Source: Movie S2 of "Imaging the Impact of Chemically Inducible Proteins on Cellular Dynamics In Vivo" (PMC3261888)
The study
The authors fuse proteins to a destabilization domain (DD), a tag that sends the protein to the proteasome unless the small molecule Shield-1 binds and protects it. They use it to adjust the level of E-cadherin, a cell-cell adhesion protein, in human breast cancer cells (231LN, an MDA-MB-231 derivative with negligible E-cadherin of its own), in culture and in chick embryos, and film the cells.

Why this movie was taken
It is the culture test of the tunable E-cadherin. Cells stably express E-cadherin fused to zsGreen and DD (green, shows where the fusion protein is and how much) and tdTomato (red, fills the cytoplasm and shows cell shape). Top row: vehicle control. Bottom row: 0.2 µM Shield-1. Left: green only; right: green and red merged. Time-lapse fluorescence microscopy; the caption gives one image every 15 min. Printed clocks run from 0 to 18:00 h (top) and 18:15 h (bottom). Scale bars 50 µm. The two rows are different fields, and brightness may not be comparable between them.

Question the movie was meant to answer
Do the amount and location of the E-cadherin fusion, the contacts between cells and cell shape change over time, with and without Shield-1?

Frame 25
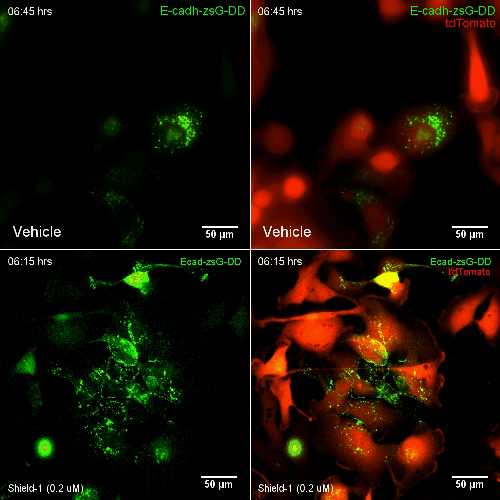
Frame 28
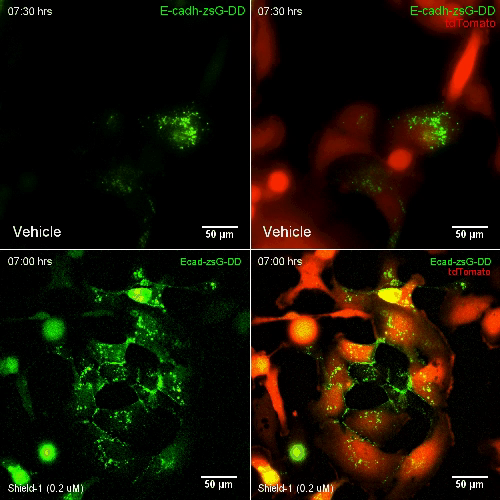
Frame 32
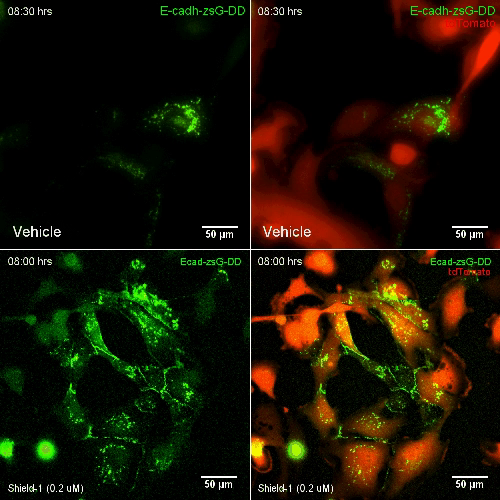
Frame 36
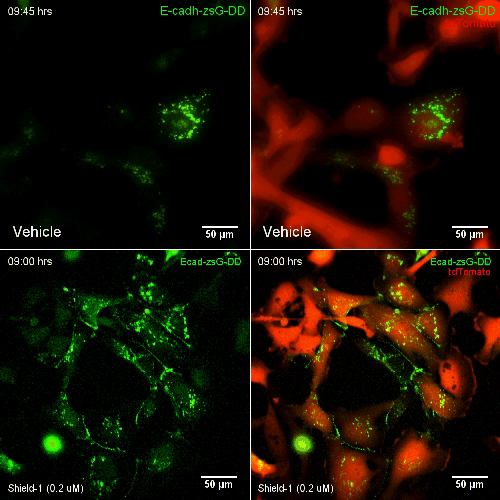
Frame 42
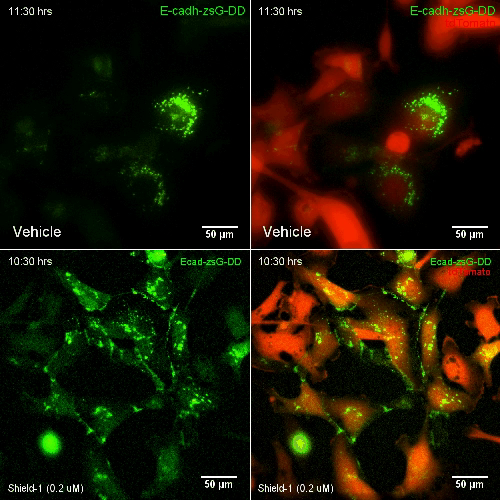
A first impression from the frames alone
E-cadherin edge lines form, peak and then give way to puncta while Shield-1 is nominally present. Seen: beaded edge lines appear from about 06:15, are extensive at 08:00-12:45, break into patches by 13:30, and cells are mostly dotted with puncta at 17:45-18:15, when focus is sharp again and only a few lines remain. Junctions would ordinarily be expected to mature rather than disappear if the protein stayed stable. Inference: weak junctions may be torn by contractility and internalized, cells may be too spread to stay in contact, or Shield-1 may become limiting. Poor focus between 14:00 and 16:45 hides the transition, but cannot explain the sharp punctate end state.

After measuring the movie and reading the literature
Induced cell junctions appear, peak, then fade
In one filmed field, cancer cells given a low dose of a drug that protects an added adhesion protein build glowing lines where they touch and lose most of them by 18 hours; the paper already plots this rise and fall and blames the drug running out.

The tests that would settle the cause cannot be run here: re-adding Shield-1, measuring free ligand or surface E-cadherin, z-stacks, or a second culture field at this dose. What follows concerns one field.

In that field the cells begin as rounded clumps, spread, and by 5-6 h carry beaded green E-cadherin lines on shared edges. The lines are most extensive at 7-8 h, still conspicuous at 12 h, and mostly gone at 18 h, when cells are spindle-shaped or stellate and joined by thin strands. By eye I count about 7-8 lines at 08:00, 8-9 at 12:00 and 0-2 at 18:00 (unblinded). Elongated green peaks fall by 61-86% over three thresholds. Ridge length falls 46%, but between 10% and 59% with other settings, and this filter also responds to E-cadherin-free cells. Focus was lost at 13:45-17:00 and had recovered in the last three frames, so the sharp end state is not blur.

The wording "give way to puncta" is too strong. Round dots number 118, 88 and 63 at the peak and 125, 91 and 60 at the end, depending on threshold. A cruder fragment count rose from 20 to 31. Dots also occur in vehicle cells and beside good junctions at 1.0 µM. The lines go and the dots remain; conversion is not shown.

The reader expected junctions to mature because Shield-1 was nominally present. The paper says otherwise: 0.2 µM was chosen as a limiting dose, and junctions in this very movie form within 4 h and then decline. Figure 5B shows the field; Figure 5C plots the rise and fall, with plateaus at 0.5 and 1.0 µM. Limiting Shield-1, the reader's third option, is thus the authors' explanation and the best supported. A reporter decline in vivo agrees (Fig 6D).

Evidence against certainty: the conditioned-medium bars at 0.2 µM are flat near zero, so that test does not itself show exhaustion. The culture reporter still rises while junctions fall. In S7, green relative to tdTomato falls 26% and then rebounds, with flat ridge length. At 1.0 µM in vivo (S4) green only gains. Whether protein loss or cell separation comes first is unresolved.

Conclusion: real, but already reported, plotted and explained in the source paper.

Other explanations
1. Mechanical separation (cells migrate apart; engaged length falls even with protein present). About 18% as main cause; likely contributes anyway. For: gaps open and at 18:00 cells are stellate, joined by thin strands; one line by the central cell is lost at 13:15-13:45 as the cell withdraws. Against as sole cause: Fig 5C plateaus at higher dose. Another arc at upper right lasts from about 10:30 to about 14:45 and then fades, so two followed lines give no common order, and blur starts at 13:45.
2. Internalization into endosomes with protein conserved. About 7%. Against: round dots do not increase (118 to 125, 88 to 91, 63 to 60), are plentiful at the peak, and vehicle cells have them. A flat count does not exclude rapid turnover; no endosome marker. Dots may instead be degradation-related: zsG-DD co-localizes with 20S proteasome, R=0.73 without Shield-1.
3. Focus, bleaching or display scaling alone. About 10%. Focus is recovered at the end. Bleaching and scaling cannot be excluded for intensity, but should dim dots too, whereas the round count holds.

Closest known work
PMC3261888 (source, opened): the nearest. Same movie, same rise and fall, plotted and explained. Left over here: only the count that round dots stay flat while elongated signal falls, in one field, and the caution on Fig 5D.
PMC2656544 (opened): inducible E-cadherin in MDA-MB-231 goes to contacts and makes epithelium-like clusters; constitutive expression gave no stable membrane clones, with protein mostly in the Golgi network. Same parental cell and junction gain; no degron, and no junction decay in the passages read.
PMC8091128 (opened): Rac1-PAK1 removes E-cadherin from keratinocyte junctions by micropinocytosis without degradation. Resembles the internalization rival; different cells and trigger.
PMC3440426 (not opened): abstract states DD rescue by Shield-1 is reversible and dose-dependent; a lead only.

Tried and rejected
Ridge length as a pure junction measure: traces cell bodies and strands, rises in E-cadherin-free S1, and varies 10-59% with settings. Small-fragment count as a puncta count: rose 20 to 31, not confirmed by shape-based peaks. My earlier statement that S7 shows no fall: corrected, since normalising to tdTomato gives a 26% fall followed by a rebound. Comparing S6 and S7 across 12 h: ratios jump 0.811 to 0.506, so the movies are not on one scale. Background as gain reference: clipped early. Repeated frames: none flagged. Following single lines through the decline: blur from 13:45 prevents it.

